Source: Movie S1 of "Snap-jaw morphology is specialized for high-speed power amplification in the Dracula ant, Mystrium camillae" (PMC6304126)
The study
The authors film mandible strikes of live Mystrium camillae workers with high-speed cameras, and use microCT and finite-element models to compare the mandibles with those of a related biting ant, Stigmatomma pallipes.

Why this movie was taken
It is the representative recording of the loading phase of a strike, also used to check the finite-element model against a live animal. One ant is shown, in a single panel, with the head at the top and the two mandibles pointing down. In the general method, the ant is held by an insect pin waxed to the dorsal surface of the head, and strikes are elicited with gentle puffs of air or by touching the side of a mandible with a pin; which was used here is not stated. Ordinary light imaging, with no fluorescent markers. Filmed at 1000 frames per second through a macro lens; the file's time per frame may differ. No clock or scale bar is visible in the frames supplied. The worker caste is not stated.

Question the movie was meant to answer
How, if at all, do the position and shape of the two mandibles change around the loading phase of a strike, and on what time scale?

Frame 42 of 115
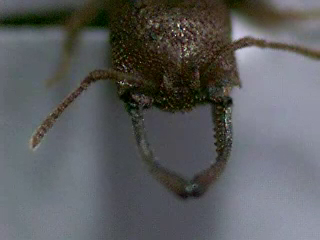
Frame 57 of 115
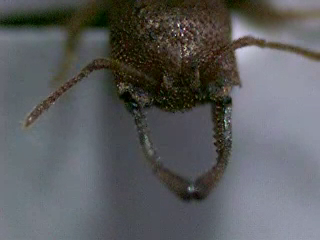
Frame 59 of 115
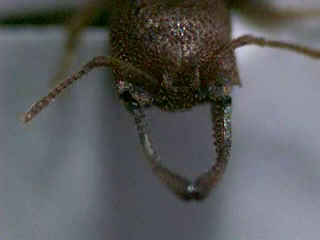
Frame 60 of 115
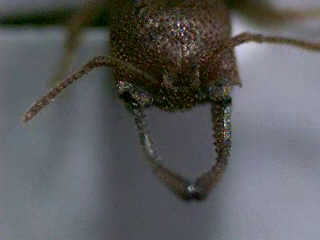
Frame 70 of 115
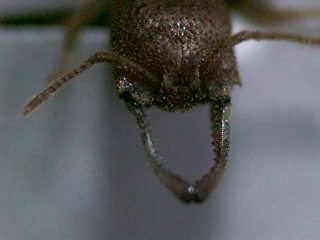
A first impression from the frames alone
Around frame 50 jaws and both antennae change behaviour together, as if a whole-head motor programme switched on. Seen: three changes fall close together. The untoothed blade finishes pushing the tips back and both bases begin their steady, nearly equal inward turn (about frame 50). The toothed-side antenna stops its forward swing and later reverses. The untoothed-side antenna, until then drifting back slowly, visibly quickens between about frames 46 and 53. Before this the two antennae moved in opposite senses; afterwards both retract. Established: insect antennae and mandibles are moved by separate muscle groups in the head, so this is not passive linkage. Inference: the first 50 ms may be a positioning contest, and one central command may then start loading and antennal withdrawal on both sides. This goes beyond the earlier note that retraction accompanies loading: it suggests a shared onset. One strike cannot exclude coincidence.

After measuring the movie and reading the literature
Dracula ant draws antennae back while loading jaws
In the one filmed strike, a Dracula ant swung both antennae back while bending its jaws for a snap, but the changes near frame 50 came one after another rather than as one clean switch, and their cause is untested.

A Dracula ant stores energy by pressing its jaw tips together until the jaws bend. The first reader saw jaws and antennae change together near frame 50 and proposed one motor command for the whole head. The tests that would settle this, repeat strikes, braces that end without a strike, and muscle recordings, cannot be run on one movie. I tracked both antennae and both blades in the single strike available.

The changes are real. The left antenna, already drifting back, quickens from 0.29 to 1.23 px per frame at about frame 44 and eases to 0.79 at 54. The right antenna swings forward from about 28, peaks at 49 and then goes back. The left blade pushes the tips across at 44-51, the right blade turns inward at about 52, and the sides then move at nearly equal speed. Head drift is small and was subtracted.

Simultaneity does not hold well. The right antenna follows the left by 6 frames [4-8], or 2 [1-4] from the left elbow-side column; the right blade follows the left by 9 [4-13]. A single common break fits badly, though residuals are correlated and these intervals are optimistic. Within each side, jaw and antenna are not separable, which leaves a staggered command possible. The right elbow waits until 57, and the largest right movement is a jump at 59-61. The blades touch, so they count as one event; three independent units would cluster this closely by chance in 26-42% of draws. An earlier coincidence at 20-22 involves both blades, the left antenna and a foreleg.

The millisecond reading is doubtful too. The paper gives loading as 0.66-3.7 s, yet the file runs from tips apart to strike in 103 frames. I infer thinning to 6 ms per frame or more.

What survives is simpler. In this one strike both antennae move back in every smoothed step from 58 to 100. The left goes slightly further to 106-107, after the snap, and then swings forward; the right's return is seen by eye only. This looks like preparation, but cause and muscle action are untested.

The source paper compares only unloaded and loaded shapes, and I found no analysis of antennae in its text passages, supplement or six figures. The nearest case opened is the snapping termite Pericapritermes nitobei, whose antennae turn rearward 47.5 ms before the snap in 10 soldiers. The ant is a possible parallel from one strike; the only other movie opened shows no antennae.

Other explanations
1. One central command starts jaw loading and antennal withdrawal together (about 10%). FOR: breaks in both antennae and both blades lie within about 43-54; left antenna with left blade, and right antenna with right blade, are not separable in time. AGAINST: left tracks lead right ones by 2-9 frames and a single common break fits badly; left quickening is transient; left retraction began by frame 6; right elbow waits until 57. A command with different muscle delays cannot be excluded.
2. Chance alignment of spontaneous antennal sweeps (about 20%). FOR: with three independent units (two antennae, one coupled jaw pair) a cluster within 6-8 frames arises in 26-42% of random draws (5-12% if the blades are wrongly treated as independent); at 20-22 both blades, the left antenna and a foreleg also change together. AGAINST: both antennae then retract in every smoothed step from 58 to 100 and return after the strike.
3. Stimulus response to air puff or pin (about 8%). FOR: the method uses these; the right antenna jumps at 59-61. AGAINST: no tool visible; the jump follows the reversal by about 10 frames.
4. Passive linkage or head drift (about 2%). AGAINST: drift is under 2 px against tens of px. The blades themselves ARE linked at the tips, so they count as one event.

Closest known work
PMC7289866 (opened by keyword), termite Pericapritermes nitobei, 10 soldiers at 1,000 frames/s: jaw loading took 261 ms; both antennae extended forward for the first 214 ms, then turned rearward in the last 47.5 ms before the snap. Same: antennal withdrawal during the loading phase of a jaw-pressing snap. Differs: unrelated insect, asymmetric jaws, no left-right break analysis. Left as new: the same pattern in 1 strike of an ant, filling about the last half of the clip, with a staggered left-right order.
PMC6304126 (opened, source): same movie and loading, no antennae found in text.
PMC4429970 (opened by keyword): Odontomachus orients mandibles and antennae against the substrate before jumps; no retraction timing in that passage.
PMC7924744 (opened by keyword): Strumigenys trap jaws; the passages returned had nothing on antennal timing.
PMC3978267 (Mystrium revision, not opened, seen in search only).

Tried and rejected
Left blade angle from a fitted inner edge was unstable (jumps to -50 degrees) and was dropped for edge position at fixed rows; base angles were therefore not measured. Right antenna tracking at x=265-310 fails after about frame 88-98 as it blurs or leaves the frame; right scape tracking at x=240 after frame 94 also failed. Left antenna at x=70 after frame 104 was confused by the foreleg; columns x=35, 40 and 100 replaced it. A foreleg check for whole-body change found a reversal at about 21, only a slight turn at 45-49. File timing could not be read: only PNG frames are present. Eight literature searches found no report of antennal timing in Mystrium. Not runnable: repeat strikes, braces without strike, muscle recordings.

